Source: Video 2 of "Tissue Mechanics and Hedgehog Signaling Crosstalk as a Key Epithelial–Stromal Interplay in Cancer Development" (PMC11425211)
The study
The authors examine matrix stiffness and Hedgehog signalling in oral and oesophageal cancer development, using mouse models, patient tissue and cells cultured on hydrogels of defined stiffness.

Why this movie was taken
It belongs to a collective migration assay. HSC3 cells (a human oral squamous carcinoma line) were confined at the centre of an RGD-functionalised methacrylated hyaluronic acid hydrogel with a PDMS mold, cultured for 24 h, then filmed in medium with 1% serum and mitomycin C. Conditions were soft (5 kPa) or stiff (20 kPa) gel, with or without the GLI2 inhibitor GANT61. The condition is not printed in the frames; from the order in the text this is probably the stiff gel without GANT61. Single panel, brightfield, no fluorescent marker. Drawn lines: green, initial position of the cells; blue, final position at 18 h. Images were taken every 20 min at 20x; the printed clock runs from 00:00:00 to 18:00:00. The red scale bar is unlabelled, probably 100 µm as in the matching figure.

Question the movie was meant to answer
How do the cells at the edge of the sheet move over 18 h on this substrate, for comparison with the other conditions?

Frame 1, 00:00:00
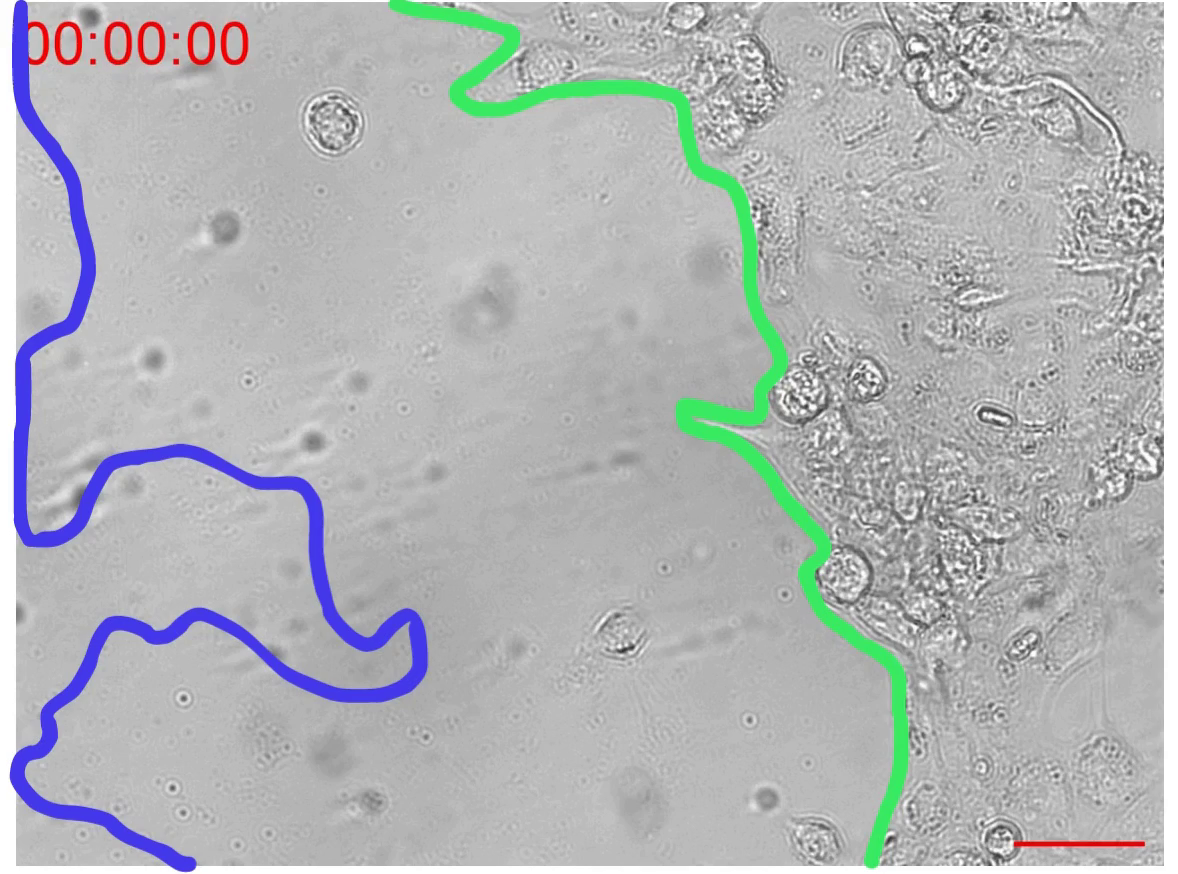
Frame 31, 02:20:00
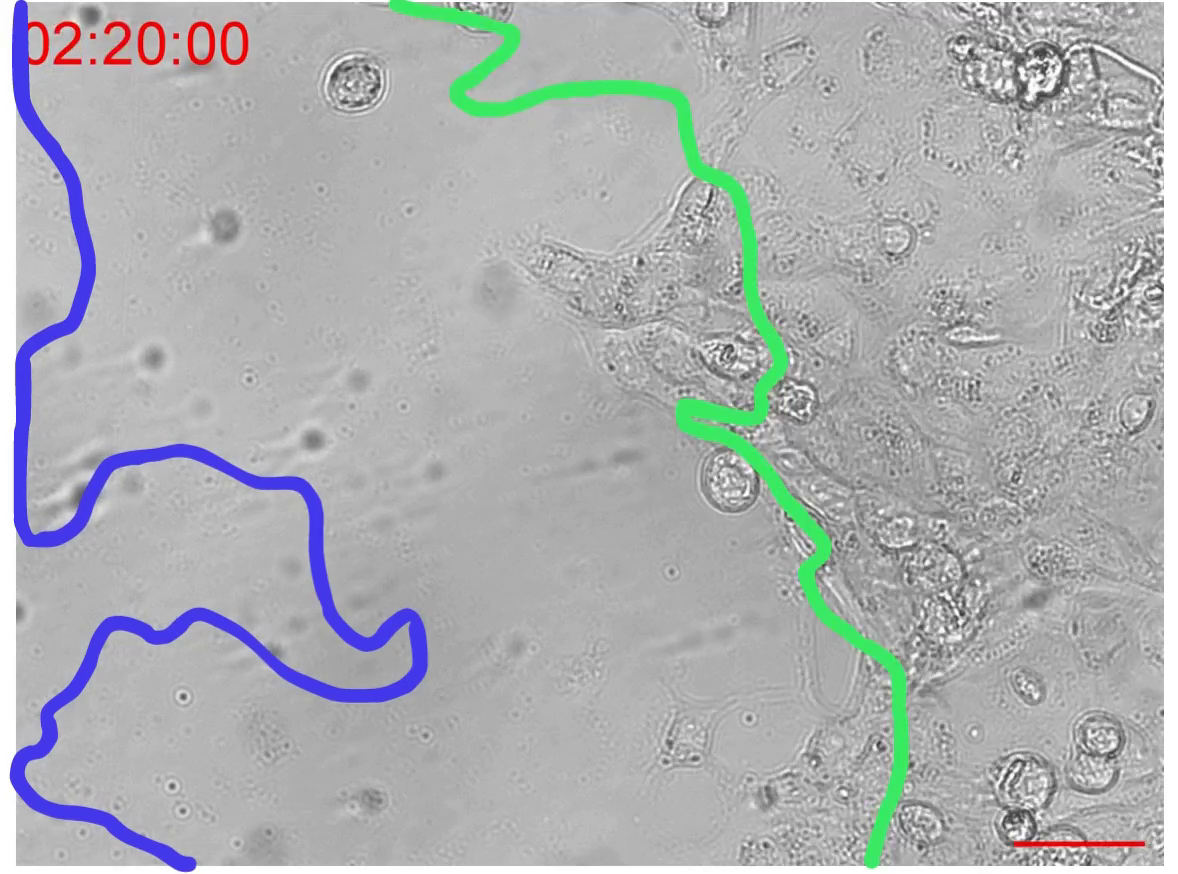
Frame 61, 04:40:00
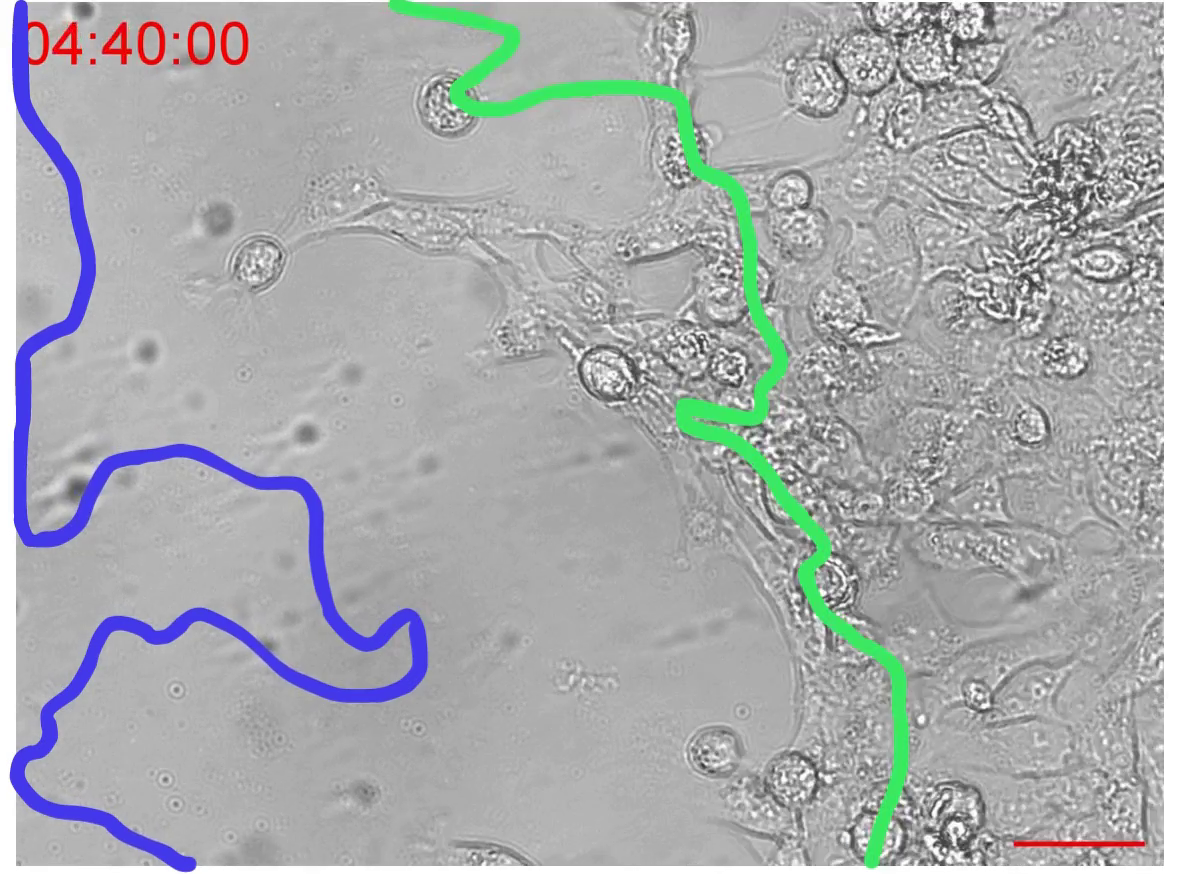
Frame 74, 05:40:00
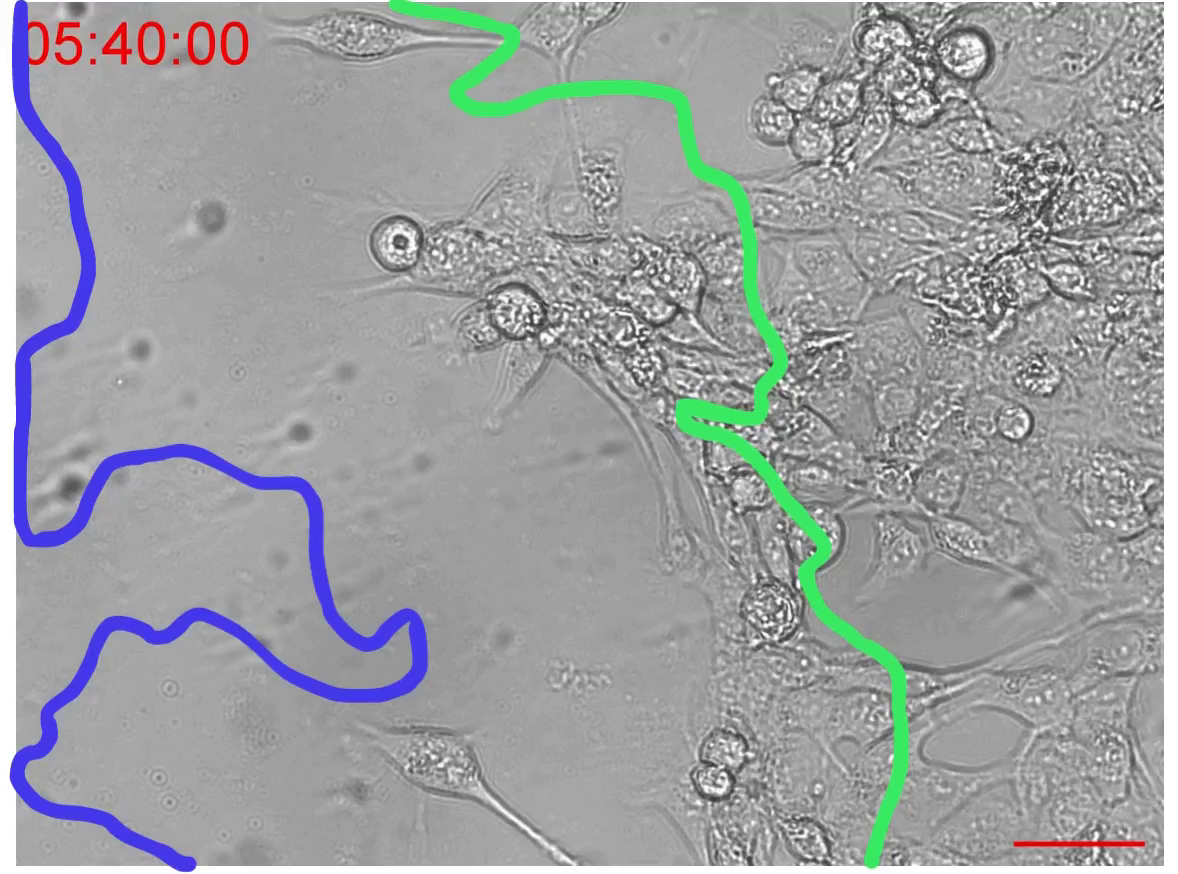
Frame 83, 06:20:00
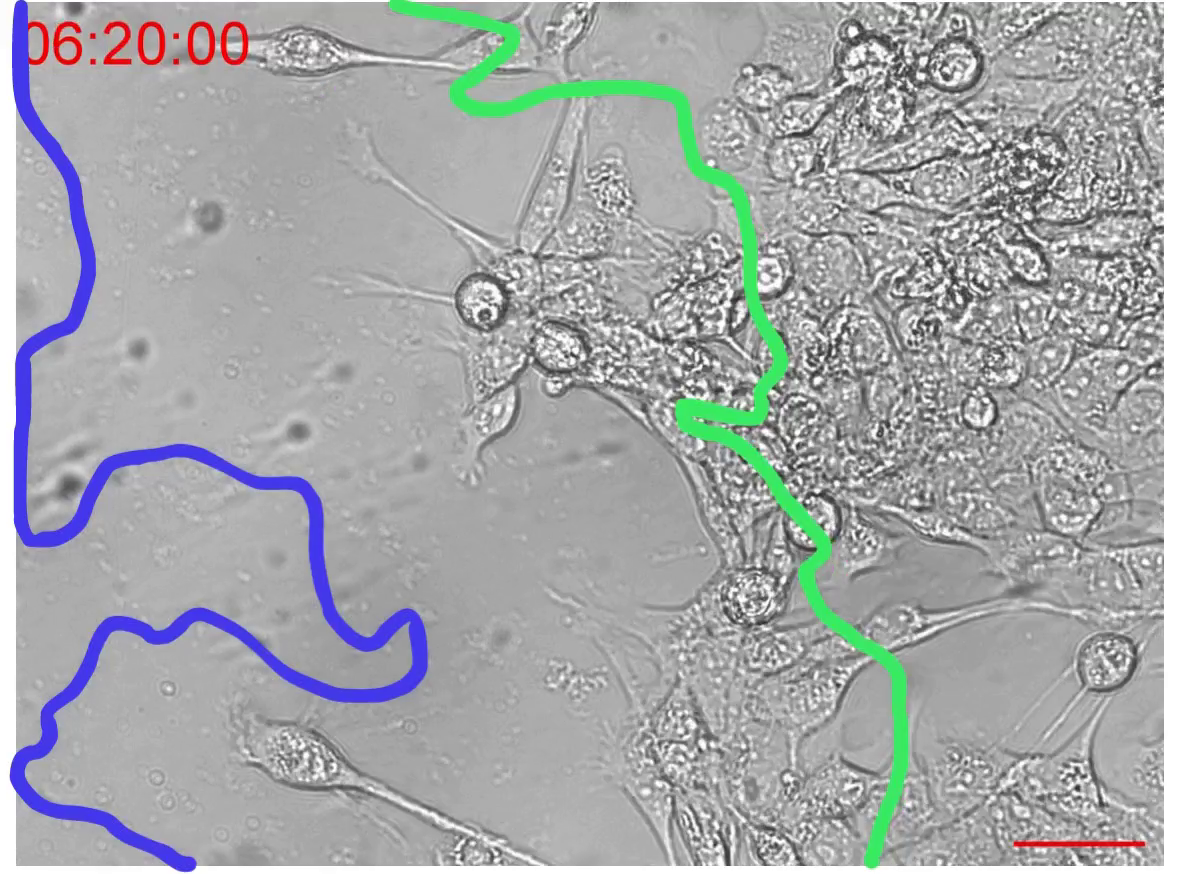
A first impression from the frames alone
The sheet interior stays still for about 3 h, then starts flowing outward at about the time its texture changes. Seen: two natural landmarks barely move toward the edge from 00:00 to about 03:00, although the front has been advancing since about 01:00. After about 03:20 both move outward. The leaf-shaped body covers roughly 0.8 scale bar by 05:40 and the clump roughly half a bar. Over 03:20 to 04:40 cell borders sharpen and strands converge on the clump. Specks on the bare gel hold position, so stage drift is unlikely. Known: in other epithelia, mobilisation can pass inward from a new free edge as a mechanical wave. Inference: the interior is recruited late and fairly abruptly. Both landmarks start at about the same time, so a sheet-wide switch in contraction or adhesion is as possible as an inward wave. The notes describe the texture change but not this delay.

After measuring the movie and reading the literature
Cancer cell sheet's interior surges forward hours late
In the one film of mouth-cancer cells on a stiff gel, the cells behind the edge made little net outward progress for about three hours while the edge advanced, then most of those that could be tracked moved outward together for about an hour.

This rests on one field: a late surge in 1 of 3 movies, the only drug-free stiff-gel one. Replication, stiffness dependence and cause could not be tested.

When a confined epithelial sheet gains free space, edge cells usually move first and the interior is recruited later, as a wave running backward. The first reader saw an interior that seemed still for three hours and then flowed outward, and could not tell an inward wave from a sheet-wide switch.

The delay is real. Patches tracked forward and back, corrected with marks on the bare gel, show about 3 µm/h net outward motion until 3:20, about 40 µm/h from 3:40 to 4:40, and about 14 µm/h later. About 65 of 90 patch-steps in the surge exceed 25 µm/h, in all three bands along the edge, and 5 of 5 landmarks that kept their match speed up. Drift or simple refocus is unlikely: gel marks barely move and gel contrast has no step. Slip of the gel's upper surface alone is not excluded.

Three details need correcting. The interior is not motionless before: a leaf-shaped body slides along the edge, and the clump retreats from it before returning. The fast phase is a pulse, although similar speeds return after 12 h. And onset does not run inward: at 3:00 the deepest patches move while near-edge ones do not, and at 5:00 the near-edge ones are last to slow.

Some results go against a clean field-wide switch. Landmark starts spread from about 2:20 to 3:40, the lower field last. The middle-depth bin pooled over 4:00-4:40 reads only 5 µm/h, possibly because a fixed gel mark lies in it. Depth bins hold 7-12 patches and were not tested statistically.

The best reading is a field-wide, roughly coordinated mobilisation, perhaps contractile, since borders sharpen, strands converge and a gap opens. Contraction is inferred; no force was measured. Recoil or push from dense cells beyond the frame is the main rival.

The other two movies lack it: one barely moves, the other moves from the start. Their outlines match the opposite Fig 3C panels from those the text implies.

The figure and passages read give only outlines and one speed plot. Delayed sheet-wide bursts at similar speed are known in restimulated keratinocytes, and backward waves after release. What is left is one further case. Replicates with a wider field and traction imaging from the medium change would decide between a global trigger and a push from behind.

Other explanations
1) Inward mechanical wave from the free edge. For: known in MDCK; the front moved first. Against: the deepest bin leads at 3:00 and stops earlier, the near-edge bin lags. Bins are small (n=7-12), so disfavoured rather than refuted. About 10%.
2) Push or elastic recoil from the dense mass beyond the frame. For: retreat then return in the upper right; deep bins first to start and to stop; lower-field landmarks start last. Against: the lower field shows little prior retreat; source off frame. About 25%.
3) Pull by leader fingers that formed at 1-3 h. For: fingers and tears seen. Against: textured front extent nearly stalls as the interior surges; near-edge bin lags. About 10%.
4) Drift, gel slip, refocus or floating debris. Against: gel-mark control, patches and bodies agreeing, gel contrast without a step. Slip of the upper gel surface alone is not excluded, since most marks are out of the focal plane. About 10%.

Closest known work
Nearest: PMC6131553 (opened by passages): serum-restimulated HaCaT sheets show a transient sheet-wide burst, peak average 37 µm/h at 8-16 h. Same: late, transient, sheet-wide, similar speed. Differs: earlier and shorter here, serum lowered to 1%, a free edge present.
PMC9371707 (opened by passages): actomyosin stress amplification precedes global displacement that begins 5-8 h after serum. Same: delayed global onset, contraction centres. Differs: cell type, trigger, stress measured there and not here.
PMC5990758 (opened by passages): mitomycin-treated MDCK released from confinement; backward velocity waves. Differs: no inward order of onset here.
PMC4109844 (opened by passages): backward waves of acceleration and coordination in tumour and MDCK wounds. Differs: direction.
PMC6110746 (abstract only): followers pull on future leaders. PMC3167843 (abstract only): sheets retract on denudation.
Left as new: one instance in oral carcinoma cells on a stiff gel, with early retreat and no inward order of onset.

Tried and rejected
Fixed-grid PIV in the main movie: interior NCC only about 0.3, rough guide only; a first parallel run returned nothing. Automatic clump tracking failed; read by eye on gridded panels instead. Landmarks that lost their match (upper round cell, granular body, rod-containing cell, small speck) were left out of the count. First drift estimate was contaminated by printed clock and lines; replaced by masked gel marks. Strict simultaneity within 20-40 min was dropped: landmark starts spread over about 80 min. A stiffness-specific claim was rejected: one movie per condition. Not run: a significance test of onset against depth (too few patches per bin). HSC3 search gave no velocity-field study.

